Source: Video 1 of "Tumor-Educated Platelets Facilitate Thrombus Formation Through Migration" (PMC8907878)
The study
The authors isolate platelets from wild-type mice and from C57BL/6 mice carrying B16-F10 melanoma, film them on coated glass coverslips in buffer or in plasma, and compare their behaviour.

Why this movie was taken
It is the wild-type platelet condition in buffer, the reference for platelets from tumour mice. Washed mouse platelets are in pH 7.4 Tyrode's buffer with human fibrinogen, casein, calcium, ADP and U46619 (a thromboxane A2 mimic), which activate them. The picture is a single grey transmitted-light view, apparently without fluorescence; the exact optics are not stated. Coloured lines are tracking overlays, a different colour for each tracked platelet, not stains. The printed clock runs from 00:00:00 to 00:04:00 over 241 frames; read as h:min:s, this is 4 min at about 1 s per frame, but the format is not explained. No scale bar is visible in the frames supplied.

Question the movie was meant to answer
How do wild-type platelets behave on the coated surface over time, do they change shape or position, and what happens if they meet?

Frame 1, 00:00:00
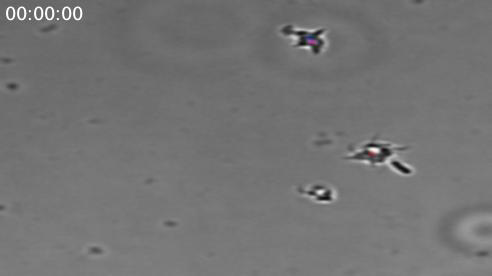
Platelets are small, anucleate cells that circulate as discs and change shape within seconds to minutes of activation. In other work, ADP acts through P2Y1 and P2Y12, and U46619 through the thromboxane receptor. Together they raise calcium, activate Rho-family signalling and switch integrin αIIbβ3 to its high-affinity state. The integrin then grips fibrinogen and couples it to actin, which pushes out filopodia and then lamellipodia, while myosin pulls back on the adhesions. Casein probably blocks nonspecific sticking. The experiment asks whether these wild-type cells only spread, or also move and interact.

Activation is already under way at clock zero, so its onset was missed. The central platelet has tapered filopodia pointing in several directions around a thick, bright body, with no broad lamella visible, which fits early spreading. The upper platelet is angular with several short arms; it carries two track marks, so it may be two cells in contact. The lower platelet is more compact, with one main projection, and is probably less spread or less firmly attached. A smooth rod beside the central platelet could be an unactivated disc seen edge-on, but a bacterium or debris is also possible. One frame cannot show migration or traction.

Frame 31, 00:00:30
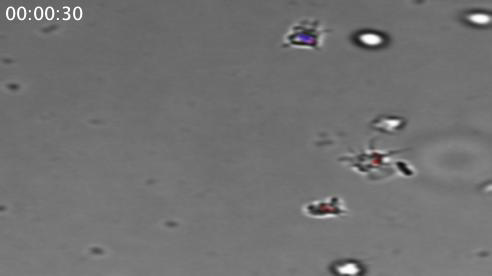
The central platelet moves from filopodia alone to early lamellar spreading while staying anchored. A thin grey sheet appears along its lower side by about 10 s, splits into pointed processes, and at 30 s fills in again as a rounded edge lying against the rod. Its body stays bright for most of the interval, so little cytoplasm has yet moved into the sheet. The comings and goings of the sheet suggest that branched-actin protrusion competes with myosin pulling on young integrin adhesions. In other work, the change from filopodia to lamellae on fibrinogen is only partial, and whole filopodia attach and detach (PMC7281675).

The upper cell, or pair, keeps remodelling its short arms in place. The lower platelet keeps changing shape and shifts by about half its length, but active crawling cannot yet be separated from loose attachment.

More platelets arrive from suspension. One settles beside the central cell by 14 s, stays close, reaches it with a fine process at 22 s, and has drifted away by 24 s, so a contact lasting several seconds still did not hold. The rod never changes shape, making a platelet less likely.

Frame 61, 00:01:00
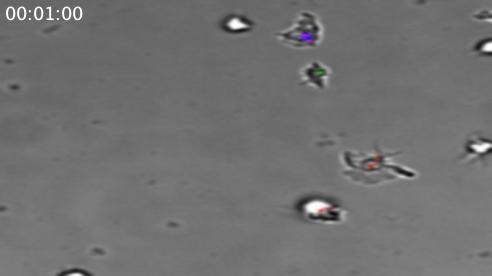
The central platelet reaches full lamellar spreading and now looks polarised. Its sheet folds back to a narrow lobe by 36 s, then by 45 s forms a broad fan along its left and lower sides, while the opposite side keeps only filopodia. The fan's sudden completeness at 44 s coincides with a change of focus, so it may have grown more gradually than it seems. From 48 to 54 s, in steady focus, the body loses about half its brightness, probably as cytoplasm moves into the sheet behind Arp2/3-driven actin growth. By 60 s the left margin has thickened into a dark fold, suggesting ruffling or retraction where adhesions gave way. The body stays put, so this is not migration yet.

The neighbouring rod swings by about 20° between 33 and 39 s, as the lobe lying against it folds back and before the new fan meets it. That suggests the platelet had hold of the rod and pulled it, though thermal motion is possible.

A platelet landing below the upper cell by 50 s is spiky by 55 s, showing how fast filopodia follow attachment, although soluble agonists could have primed it. The upper cell extends a pointed arm and becomes triangular. Rounded platelets repeatedly touch or overlie the lower platelet; one overlaps it at 60 s, but lasting adhesion is unproven.

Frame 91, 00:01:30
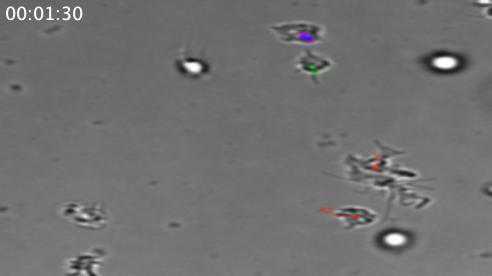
The central platelet gains a neighbour that stays. A newcomer lands on or beside its lower lamella by 70 s, is compact with two long filopodia at 75 s, then stretches outward and by 90 s has a spreading lobe and several fine processes. They remain in contact or overlapping for about 20 s, perhaps through fibrinogen bridging αIIbβ3, though both may simply share the substrate. The central cell's sheet shifts left, then crumples, while a web fills between its upper filopodia: protrusion is redistributed without the body moving.

The lower platelet loses its rounded visitor by 65 s, so that overlap did not last. It then shifts right by over half its length while flat and spiky, which favours crawling, although sliding or traction is possible.

The platelet below the upper cell extends an arm that nearly or actually touches it at 75 s, then sits closer. Another arrival, bright and rounded at 75 s, flattens within about 10 s, confirming how quickly primed platelets spread.

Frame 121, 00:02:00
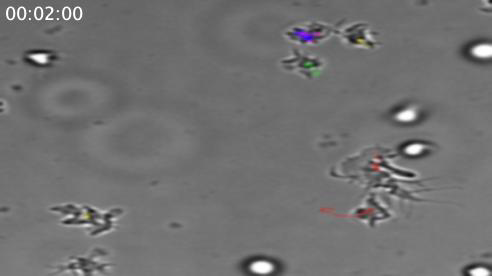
The lower platelet joins the central pair, so three cells now form a connected group. It keeps shifting right, then at 110 s a stout arm bridges to the cluster, and by 120 s it has moved slightly further. This could be myosin shortening a filopodial link, but crawling along fibrinogen would look similar. If αIIbβ3 holds them, fibrinogen is a likely bridge.

The central platelet again swaps sheet for spikes: its left lamella is broad at 95 s, ragged at 100 to 110 s, then thin and wide with a curved rim at 120 s. Its body stays anchored throughout. The attached neighbour pulls in to a clump at 100 s and then sends a fan of long filopodia outward.

A platelet lands beside the upper cell by 100 s and is spiky by 105 s. The two reach each other with fine processes by 115 to 120 s. A rounded platelet now abuts the central cell's upper filopodia, but its attachment is untested.

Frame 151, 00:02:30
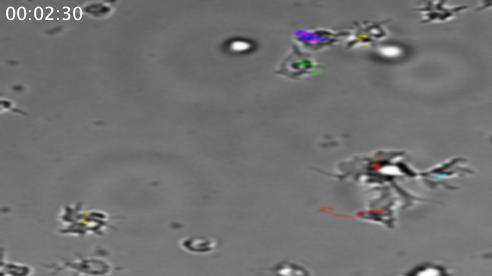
The connected group gains a fourth platelet while its lower member slows to a halt, so net displacement gives way to shape change within a cluster. The rounded cell at the central platelet's upper filopodia is gone by 125 s, when a small spiky platelet appears at the rod's outer tip; they may be the same cell. It is compact at 130 s, then extends arms outward, away from the cluster, while staying linked near the rod by a thin process. The lower platelet creeps a little further right, stops by about 140 s and flattens into a triangle, perhaps because its links to the group now balance its own traction. Rounded visitors touch it at 125 to 135 s but leave.

A bright, rounded platelet roams over the central cell from 144 s. It covers the body, moves clear of it at 147 to 149 s, and a similar one lies over it again at 150 s, so it is a separate, unattached cell. The lamella beneath becomes ragged and spiky, probably as myosin draws it back.

The upper cell and its right neighbour separate by 125 to 135 s, then reconnect through a process by 140 s, so their contact is reversible. Once relinked, the upper cell begins to move toward that neighbour, by about a third of its width by 150 s. The cell below them regains a thin lamella.

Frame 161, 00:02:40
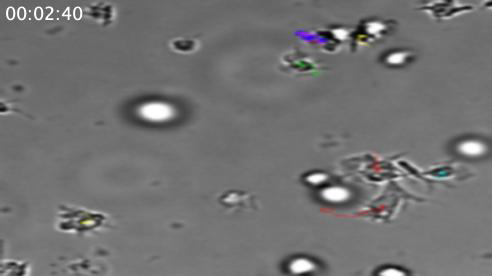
The connected group holds together while loosely attached platelets visit and leave, which points to a difference in adhesion strength. The bright body over the central platelet is beyond the rod at 152 s, and a similar one passes over the cell's left side at 153 to 155 s, while the spread cell beneath remains in place. More rounded cells reach that left side by 160 s, but none has clearly stuck. Probably their integrin bonds are too few to resist drift.

The fourth platelet fills the space between its outward filopodia with a thin web by 154 s, then draws in to a compact body with a faint sheet, still linked at the rod. The lower platelet stays put while its triangular sheet becomes ragged. Near the upper pair, which rounded platelets repeatedly overlie, the cell below withdraws its upward arm and shrinks, probably by myosin-driven retraction. A newcomer left of them settles by 152 s and stays compact, so attachment does not always bring immediate spreading.

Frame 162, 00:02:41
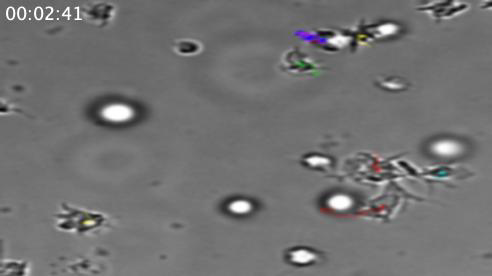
The attached platelets barely change in this second, while the loose ones move, supporting the difference in adhesion strength. The connected group keeps its links and positions. Two rounded platelets above the surface travel left by about their own width, probably carried by slow flow. Others shift only slightly and in different directions, suggesting Brownian motion or weak tethering rather than crawling.

Left of the lower platelet, a grey cell with fine processes gives way to a bright, compact body nearby. If it is the same cell, it probably tipped or lifted out of focus, because withdrawing every filopodium in a second is unlikely; replacement by another platelet is possible. The visitor beside the central cell moves upward and shows a fine process toward it, but no firm contact. Above, an overlying platelet slides outward and uncovers the upper right cell's spikes, which were therefore hidden rather than newly grown.

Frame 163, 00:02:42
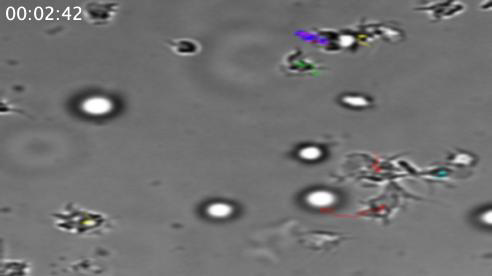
Slow flow now sorts the platelets by attachment: three rounded cells, including the one over the lower platelet's old track, move left by similar distances, while the connected group keeps its positions and links. Their matching motion favours drift over crawling. A strongly defocused platelet, if the same one, travels several times farther, as expected where flow is faster away from the glass. The attached cells probably resist through integrin–fibrinogen bonds.

The central cell's visitor moves away and appears rounded, with its fine process no longer visible, so any contact was brief. Near the lower platelet, a bright compact body gives way to a grey cell with fine processes, though identity is uncertain. Such reversals within a second fit tilting, refocusing or replacement better than filopodia regrowing, so "rounded" visitors may already be activated.

A small platelet now lies close to the fourth cell, but adhesion is unproven. The compact newcomer left of the upper pair shows a fine process, possibly early filopodial extension.

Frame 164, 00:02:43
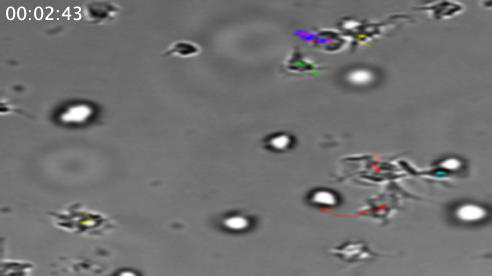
Thermal motion now looks more important for the loose platelets than the last note allowed. With nearest neighbours matched across the second, the rounded cells move left, right and upward rather than together, so steady flow alone no longer explains them. Brownian motion, perhaps with shifting currents, fits better than crawling. The leftmost one also changes from oval to angular, probably by tumbling. The rounded platelet left of the lower cell barely moves, which may indicate a weak tether, though chance could give the same result.

The connected group stays anchored and linked. The central platelet's left lamella looks flatter and less lobed, perhaps from a brief myosin pull, but this is close to second-to-second variation. The small visitor moves against or over the fourth cell; adhesion is unproven.

The body overlying the upper pair shifts outward, exposing the left cell's outline. Below them, the platelet's curved arm straightens, and the newcomer to their left shows a clearer pointed process, supporting early filopodial extension, though rotation could also reveal it.

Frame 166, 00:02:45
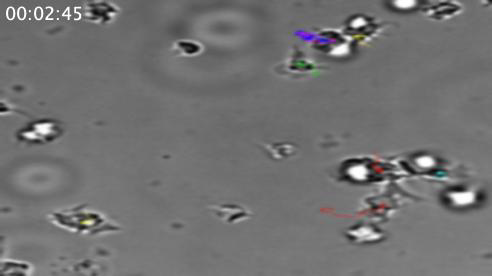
Loose platelets now come down near the glass and reveal that some were already activated. Two rounded cells between the left-hand spread cell and the connected group become grey and spiky within a second, almost in place, and stay so in the next frame. Settling or tilting into focus explains this better than growing every filopodium in a second, and ADP and U46619 probably primed them in suspension.

The rounded platelet left of the lower cell travels up onto the central cell's left lamella, so my suggested weak tether is unlikely; whether it sticks there is untested. Another reaches the upper pair, and the fourth cell's visitor slides toward the rod, so that contact was not firm. The connected group holds position.

The newcomer left of the upper pair loses its pointed process. Retraction or rotation could do this, weakening my case for filopodial extension. The leftmost drifter now looks two-lobed, perhaps two joined platelets. The left-hand spread cell looks smoother between its spikes, possibly early webbing.

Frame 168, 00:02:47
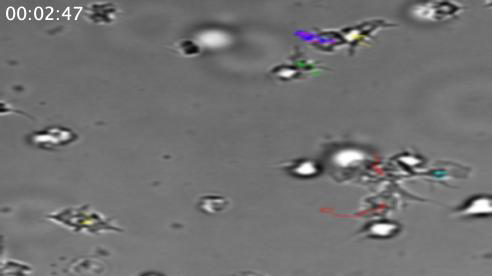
Some loose platelets uncover the attached cells, while others begin to stay. The visitor on the central cell's left lamella is gone within a second, so it had not stuck there; another rounded cell, or the same one returning, then overlies that edge. Over the upper pair, the left cell is uncovered and the right cell's long spikes emerge, although a small bright body still lies on the right cell. The fourth cell's thin sheet between two filopodia is also clearer, more likely uncovered than newly grown.

The visitor that slid inward from the fourth cell now lies along the rod instead of leaving. The two-lobed platelet at the left, which had been moving most of its width each second, slows sharply and begins to dim, as expected on meeting the glass. Another bright platelet lands against the left side of the cell below the upper pair.

Several "rounded" platelets now show pointed processes, strengthening the idea that they were activated in suspension. In other work, platelets extend filopodia within seconds of nearing fibrinogen, while still moving (PMC7281675). Of the two grey, spiky cells, the lower turns bright and oval, then grey again within two seconds, which fits tumbling rather than regrowth. A drifter's tapered tail comes close to the tip of a long filopodium from the group, a possible tether but unproven.

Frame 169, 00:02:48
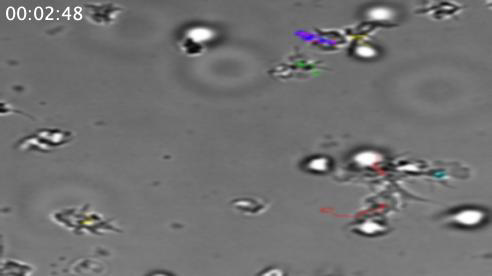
The attached platelets hold their ground while most loose ones jostle over them, again separating firm adhesion from passing contact. The connected group keeps its links, and its lower member's outline barely changes. Around it, two rounded cells at the central platelet shift right while the one below and the drifter beyond shift left, favouring thermal motion over uniform flow. The visitor at the rod behaves differently: it stays there and flattens across the rod, a candidate for real adhesion.

The possible tether from the last note now looks unlikely: the drifter and its tapered tail move past the tip of the group's long filopodium, which neither bends nor follows.

A bright body abutting the cell below the upper pair becomes grey and ragged almost in place. This fits an already activated platelet settling or tilting into focus better than one-second spreading. Two rounded cells now overlie or flank the right upper cell, so its brief exposure ends. Another comes against the compact newcomer to their left, but adhesion is untested. The two-lobed platelet at the left settles further: it is greyer, barely moves and shows a process on its outer side, so it looks like one activated platelet landing rather than a drifting pair.

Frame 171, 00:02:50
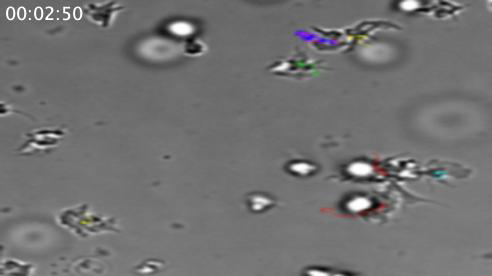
Most visitors over the attached platelets lift off, move around them or return, but the one at the rod stays. It is now ragged, with bright lobes beside the rod, and has held the same place for about three seconds, so capture by the connected group is likely. Over the upper pair, one rounded body slides outward and the other blurs almost in place, as if rising from the glass. Both attached cells remain, and the right one's long, curved arms are exposed rather than newly grown.

Beside the central platelet, a visitor appears to press against or overlap its left edge at 169 s, where fine processes point outward, then a rounded cell sits apart again at 170 s. If it is the same cell, any bonds broke within a second. The visitor below the lower platelet moves up over its left side, but the spread cell and its links do not follow, favouring thermal motion above the surface.

The ragged platelet abutting the cell below the upper pair stays there and becomes brighter and tapered, another candidate for adhesion, though two seconds prove little. The two-lobed platelet at the left no longer travels; it keeps its place and extends a long process, as a newly attached platelet sending out a filopodium would.

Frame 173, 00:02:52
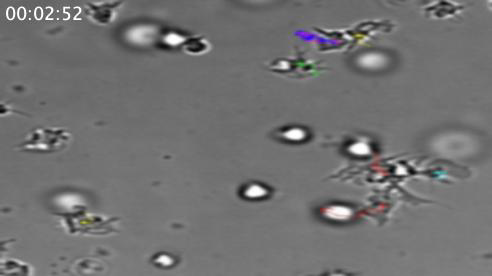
The central platelet's left side is uncovered as its visitor moves away along the upper edge. Several fine, branching processes lie there rather than a broad sheet, so the cell has probably swapped lamella for spikes again while hidden, perhaps as myosin pulled the sheet back between integrin adhesions. The visitor over the lower platelet slides off to the left, and neither the spread cell nor its links follow, so that overlap was not capture.

The platelet at the rod did stay. It is now a compact, bright body wedged between the rod and the central cell and has hardly moved for about four seconds, so it is probably the group's fifth member. The contrast with the visitors fits a requirement for enough integrin bonds before drift can be resisted, though the bonds are not visible.

The newly settled platelet at the left also keeps its place, grey and ragged with short processes. The platelet abutting the cell below the upper pair stays put and looks more compact, strengthening the case for adhesion.

The upper right cell's long, curved arm looks shorter and kinked once a blurred body clears it. Retraction is possible, but bending or lifting of a poorly attached tip could look similar. The left-hand spread cell broadens between its spikes, possibly by webbing, though only the last frame shows it.

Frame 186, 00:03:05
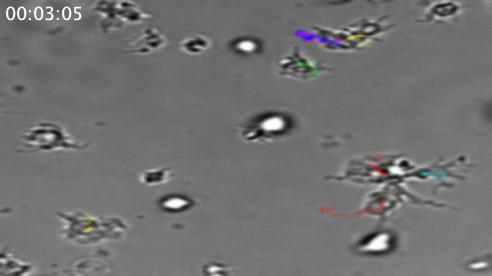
The connected group now holds five platelets and starts to draw inward. The platelet that reached the rod stays wedged between rod and central cell for the whole interval, while the rod tips up at 175 s and is then seen end-on as a dark dot, perhaps pushed by its new neighbour. The fourth platelet's body moves toward the group by over half its compact width, while its smooth outer lobe breaks into a fan of long, branching filopodia left behind. Myosin pulling the body along its link is likely, though crawling is possible.

Members still switch between sheet and spikes independently. The central platelet's left side, all branching processes at 172 s, fills in by 179 s as a thin sheet with one filopodium beyond it, just as the fourth cell loses its lobe. Opposite changes in linked cells suggest that each locally balances branched-actin protrusion against myosin pull, despite sharing the same agonists.

The upper left platelet has moved clear of its early track and now meets its partner directly. The tracked left-hand cell forms a webbed polygon by 182 s, then two broad lobes, and the newly settled cell above it grows long filopodia by 183 s.

Other loose platelets still pass: two joined by a process at 174 s have separated by 176 s. The bright body abutting the cell below the upper pair dims into a ragged process on that side, so it probably flattened there.

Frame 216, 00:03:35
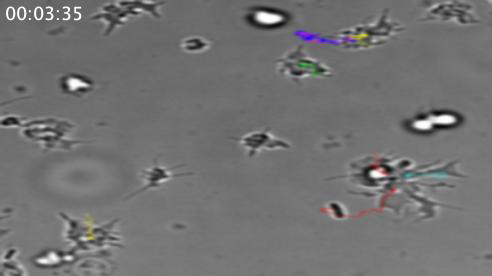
The clusters tighten while newly settled platelets continue to activate. In the upper pair, the left cell keeps travelling into its partner: its track lengthens throughout, and its trailing edge draws in by most of its width after about 200 s. In the connected group, the fourth platelet's body moves inward by about another compact width, webbing its outer fan; the lower member's track climbs toward the central cell; and the captured bright platelet shifts from the rod onto the central body. Myosin shortening the contacts between cells is likely, though crawling is possible and changing outlines could shift some track centres.

Two platelets at the centre of the field show activation well because they stay in place. One is compact until 195 s, star-shaped by 200 s, and has a broad arm by 215 s; its left-hand neighbour extends long, radiating filopodia over about 15 s. This gradual change favours actin-driven growth over tilting into focus. A third platelet stays compact throughout despite sharing the agonists, so receptor activation alone does not set the pace.

The left-hand tracked cell trades lobes for spikes and creeps downward. A second smooth rod arrives from the left and swivels on the lower platelet's old track, while the first remains end-on in the group. Two freely turning rods of the same form make bacteria more likely.

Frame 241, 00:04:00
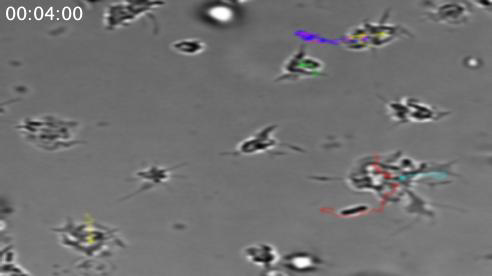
A small attached platelet is drawn into its larger spread neighbour on the left. A thin process links them until about 223 s; over the next 8 s the gap closes, and by 240 s the small body lies within the neighbour's outline, while the larger cell hardly shifts. Myosin shortening the link while the larger cell holds firmer integrin adhesions is likely, but the small cell could have crawled. Fusion is not implied.

The connected group also recruits and compacts. A spiky newcomer lands against the central platelet's left edge at 223 s and stays, so the edge at the end is probably partly this sixth cell. The captured bright platelet dims and broadens from about 230 s, suggesting that it spreads over the central cell rather than leaving. The tracks of the central, lower and fourth cells now end almost together, and the upper pair has shortened by about a third since 2:00.

The bright two-lobed body above the group settles by about 220 s, has filopodia by 228 s, and stays as two bodies in contact. Another platelet lands near the bottom by 223 s and remains compact. The central-field star-shaped cell replaces its broad arm with an upward one and longer filopodia. Over four minutes, wild-type platelets remodel constantly, and several move by one to two of their own lengths, chiefly toward neighbours.

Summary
Platelets primed by ADP and U46619 attach, spread, move and gather. In other work, αIIbβ3 grips fibrinogen, actin extends filopodia and lamellae, and myosin pulls back; this label-free movie shows the shapes, not the molecules. The central platelet is spiky at 0:00, fully spread by 1:00, then alternates between sheet and filopodia. In other work, platelets on fibrinogen change only partly from filopodia to lamellae (PMC7281675). Linked neighbours switch independently, so local actin–myosin balance probably matters more than the shared agonists.

A newcomer joins it by 1:10–1:30, the lower platelet by 2:00, a fourth by 2:30, a fifth at the rod by about 2:50 and probably a sixth at 3:43. Most loose platelets meanwhile touch and leave, moved mainly by thermal motion and perhaps currents. Some come into focus already spiky, probably activated in suspension.

Cells also draw together. The upper left platelet travels toward its partner from about 2:05 onward, with its trailing edge drawn in most clearly around 3:20–3:35. The fourth cell's body moves inward from about 2:55, and a small platelet joins its larger left-hand neighbour by 4:00. The central, lower and fourth tracks end almost together, so the group compacts as it recruits.

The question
Largely answered for this field. Shape change is clear: wild-type platelets repeatedly exchange filopodia and sheets (0:00–1:00, 2:52–3:05). Position changes too. The lower platelet shifts right by about one to two of its own lengths between 1:02 and 2:15, first while apart from the group, so it is the best candidate for crawling. The upper left cell moves by over one length after touching its partner. The central cell largely stays anchored, and background debris moves far less.

Meetings have different outcomes. Most rounded visitors leave (2:40–2:52), but one stays at the rod; some contacts reverse (2:05–2:20); some attached cells stay linked and draw closer (2:00, 2:20–4:00). Lasting contact is visible; the bonds and forces are not. With one field and no scale bar, the movie cannot give speeds in real units or show what is distinctive about wild-type cells. The companion tumour-platelet movie in buffer also shows converging tracks, so convergence itself is not special to wild-type cells.

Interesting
1. Tracks converge at contacts. The upper left, fourth and lower cells end beside or within their partners, perhaps a miniature version of clot retraction. I am confident in the convergence, less so in the cause, since crawling toward a neighbour would look similar and merging outlines can shift track centres. Test with blebbistatin, αIIbβ3 blockade and traction-force microscopy.

2. Platelets sharing agonists behave differently on arrival. One near the upper pair stayed compact through 3:35 while two in the central field grew arms; one visitor was captured at 2:47–2:50 while others crossed the same cells and left. The difference is clear; differing age, calcium response or integrin engagement is a guess. Test by imaging calcium and active αIIbβ3 together, with an age marker.

3. Two rods are present. One touches the central platelet from the start, swings as a lobe folds back at 0:33–0:39, and stands end-on in the group after 2:55; a second arrives by 3:07 and turns freely on the lower cell's old track. Similar rods appear in the tumour-platelet buffer movie, and none were seen in the frames examined from two plasma movies, so they may come with the buffer. In other work, migrating platelets capture bacteria (PMC9139458, PMC7666582). Bacterial identity is plausible but unproven, and contamination could itself activate platelets. Test with DNA stain, culture and sterile-filtered buffer.

